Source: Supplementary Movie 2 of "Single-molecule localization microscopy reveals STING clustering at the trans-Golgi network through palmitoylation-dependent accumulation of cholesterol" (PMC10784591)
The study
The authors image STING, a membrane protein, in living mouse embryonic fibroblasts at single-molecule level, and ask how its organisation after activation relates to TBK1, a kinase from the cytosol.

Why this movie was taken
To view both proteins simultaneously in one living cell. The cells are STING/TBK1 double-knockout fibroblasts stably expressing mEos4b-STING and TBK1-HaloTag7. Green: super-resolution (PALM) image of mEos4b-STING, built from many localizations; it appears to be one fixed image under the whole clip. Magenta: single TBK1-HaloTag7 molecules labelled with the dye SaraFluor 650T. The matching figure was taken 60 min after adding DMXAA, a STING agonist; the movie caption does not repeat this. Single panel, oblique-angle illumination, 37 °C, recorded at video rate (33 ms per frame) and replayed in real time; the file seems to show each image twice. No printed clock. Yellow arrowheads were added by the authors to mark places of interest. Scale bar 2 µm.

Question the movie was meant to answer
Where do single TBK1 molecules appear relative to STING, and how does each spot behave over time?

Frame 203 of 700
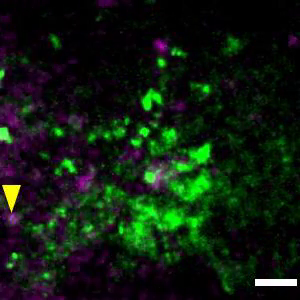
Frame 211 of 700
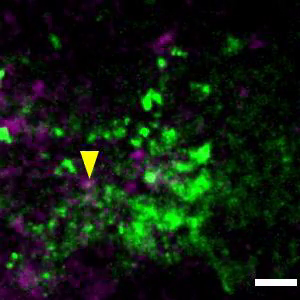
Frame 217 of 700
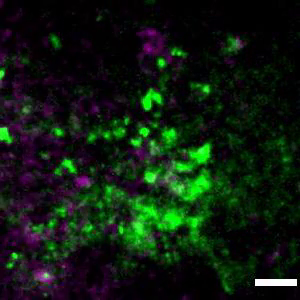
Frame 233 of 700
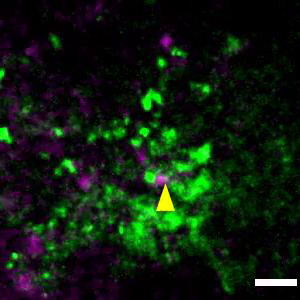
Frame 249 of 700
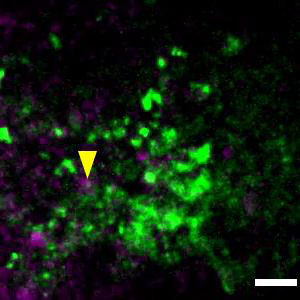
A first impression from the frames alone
TBK1 slows repeatedly in a zone nearly empty of mapped STING. Seen: compact TBK1 appears here in separate episodes: about frames 200-240 (with a mobile interval), briefly at 369, and from about 515 for roughly 1.1 s. The last episode drifts at about 0.1 µm² per second and lies near the same place at 519 and 559. Known: TBK1 also binds other adaptors, for example optineurin, NAP1, SINTBAD and TANK. Free cytosolic TBK1 should blur out within one exposure. Inference: TBK1 may ride on a STING-independent carrier here, or on mobile STING that a time-summed map does not register. If the former, slow TBK1 alone cannot be counted as STING binding in this assay.

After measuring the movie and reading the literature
A few slow TBK1 spots away from STING
In one cell, two single spots of the kinase TBK1 lingered for about half a second and about two seconds roughly half a micrometre and one micrometre from any mapped STING, but such spots are no commoner there than elsewhere and the movie cannot show what holds them.

First, what could not be tested: the claim needs TBK1 imaged without STING, or STING tracked at the same moment, and a dye-only control. None is in these files, and the only other movie has no STING channel. The cause is therefore untested.

STING activated by DMXAA gathers at the trans-Golgi network and draws in the cytosolic kinase TBK1. The finding says TBK1 also slows repeatedly where almost no STING is mapped. What is seen is smaller: two clearly slow spots in one cell. At frames 221-241 one sits still, 0.4-0.6 µm from mapped STING. At 513-575 another wanders slowly, 0.7-1.5 µm away. Both look like single emitters and vanish within one decoded step. The visit at 369 is mobile and too short to count.

The clock needed correction. Cluster visits timed in Fig. 8b appear at file frames 315-343 and 643-651, giving 33 ms per file-frame number. The last track therefore lasted about 2.1 s, and its diffusion is about 0.07 µm²/s.

The zone is not a hotspot. Four of 54 tracks of at least four fits lie in its 50 µm². Taking one track per site, fewer lie on weak green than random shifts predict (6 of 35 against 15). For longer tracks that shortfall is weak (P = 0.04 or 0.20 by threshold), and in the right part of the field 4 of 13 long tracks lie on 32% of the area, simply what area predicts. So I claim only no enrichment.

Several causes remain. The green map is a fixed, thresholded, compressed sum, so sparse or moving STING would vanish from it. TBK1 is known on endosomes, NAP1 puncta and basal puncta. Stuck dye is possible, chiefly for the immobile spot. So is misregistration: the second cluster visit lies 0.37 µm from the cluster centre, against 0.07 µm for the first, so I withdraw my earlier statement that both fitted within 0.1 µm. This does not reach the last track. Nor can I show that the mobile spots just before each stop are the same molecules.

The paper measures residence only inside STING clusters, but Fig. 8f already counts TBK1 spots by nearby STING, and the lowest bin is well filled. Supplementary Figs 1, 10 and 13 show nothing closer. What is left as new is the duration and motion of two such spots. The caution that slow TBK1 alone is not STING binding is sound, but the paper scores overlap with STING against a chance control, not slowness.

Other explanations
1. Unmapped mobile or dark STING beneath the spot (about 35%). For: incomplete mEos4b sampling (established knowledge), thresholded display, compression zeroing faint green in blocks. Against: no direct evidence of STING there.
2. STING-independent carrier or adaptor (about 17%). For: TBK1 puncta on FYVE endosomes, NAP1 puncta, basal puncta. Against: no marker.
(1 and 2, plus about 13% unassigned, make the 65% above.)
3. Dye or ligand stuck to glass, or other nonspecific spot (about 20%). For: area-proportional frequency of long tracks; the zone may be over the nucleus or outside the cell, undecided because magenta illumination falls off to the right. Against: the 513-575 spot keeps moving (MSD rises 0.036 to 0.131 µm²); the 221-241 spot, being immobile, is not protected by this.
4. Misregistration or drift (about 10%, for the 221-241 spot only). My first statement that both cluster visits superimpose within 0.1 µm was wrong: visit 1 is 0.07 µm from the green centroid, visit 2 is 0.37 µm away, as Fig. 8b also shows. An offset of that size nearly reaches the 0.4-0.6 µm gap at 221-241 but not the 0.7-1.5 µm gap at 513-575.
5. Noise or compression (<3%): peaks 20-50 times the MAD over consecutive decoded frames.

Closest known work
Nearest: PMC10784591 (opened; source). Same movie; Fig. 8f already counts TBK1 spots with few STING nearby. Left over: the duration and motion of two such spots.
PMC11914254 (opened): EGFP-TBK1 puncta on FYVE/CD63 endosomes, moving along FYVE structures. Same idea of TBK1 on other carriers; overexpressed ensemble puncta, not single molecules with a STING map.
PMC3169550 (opened): adaptors in distinct places, TBK1 drawn to NAP1 puncta; overexpressed immunofluorescence.
PMC8214690 (opened): basal cytosolic TBK1 with intermittent puncta; not single-molecule.
PMC10511044 (opened): same group, TBK1 puncta positive for STING at the TGN; ensemble imaging.
PMC13582825 (abstract only): NAP1 condensates concentrate TBK1.

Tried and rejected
Hotspot: rejected, not enriched by any threshold of length, brightness or green.
Strong depletion: weakened; holds for tracks >=4 fits, not reliably for >=8 (P = 0.04 or 0.20; 4/13 on 32% of area at x>=130).
Episode at 369 as slow: rejected.
Noise: rejected.
Misregistration: rejected for 513-575, not for 221-241.
Doubled-frame timing: contradicted by Fig. 8b, though even-numbered frames were not decoded.
Magenta haze as a guide to nucleus, cell or glass: inconclusive.
Literature searches for single-molecule TBK1 returned only the source as a direct match.

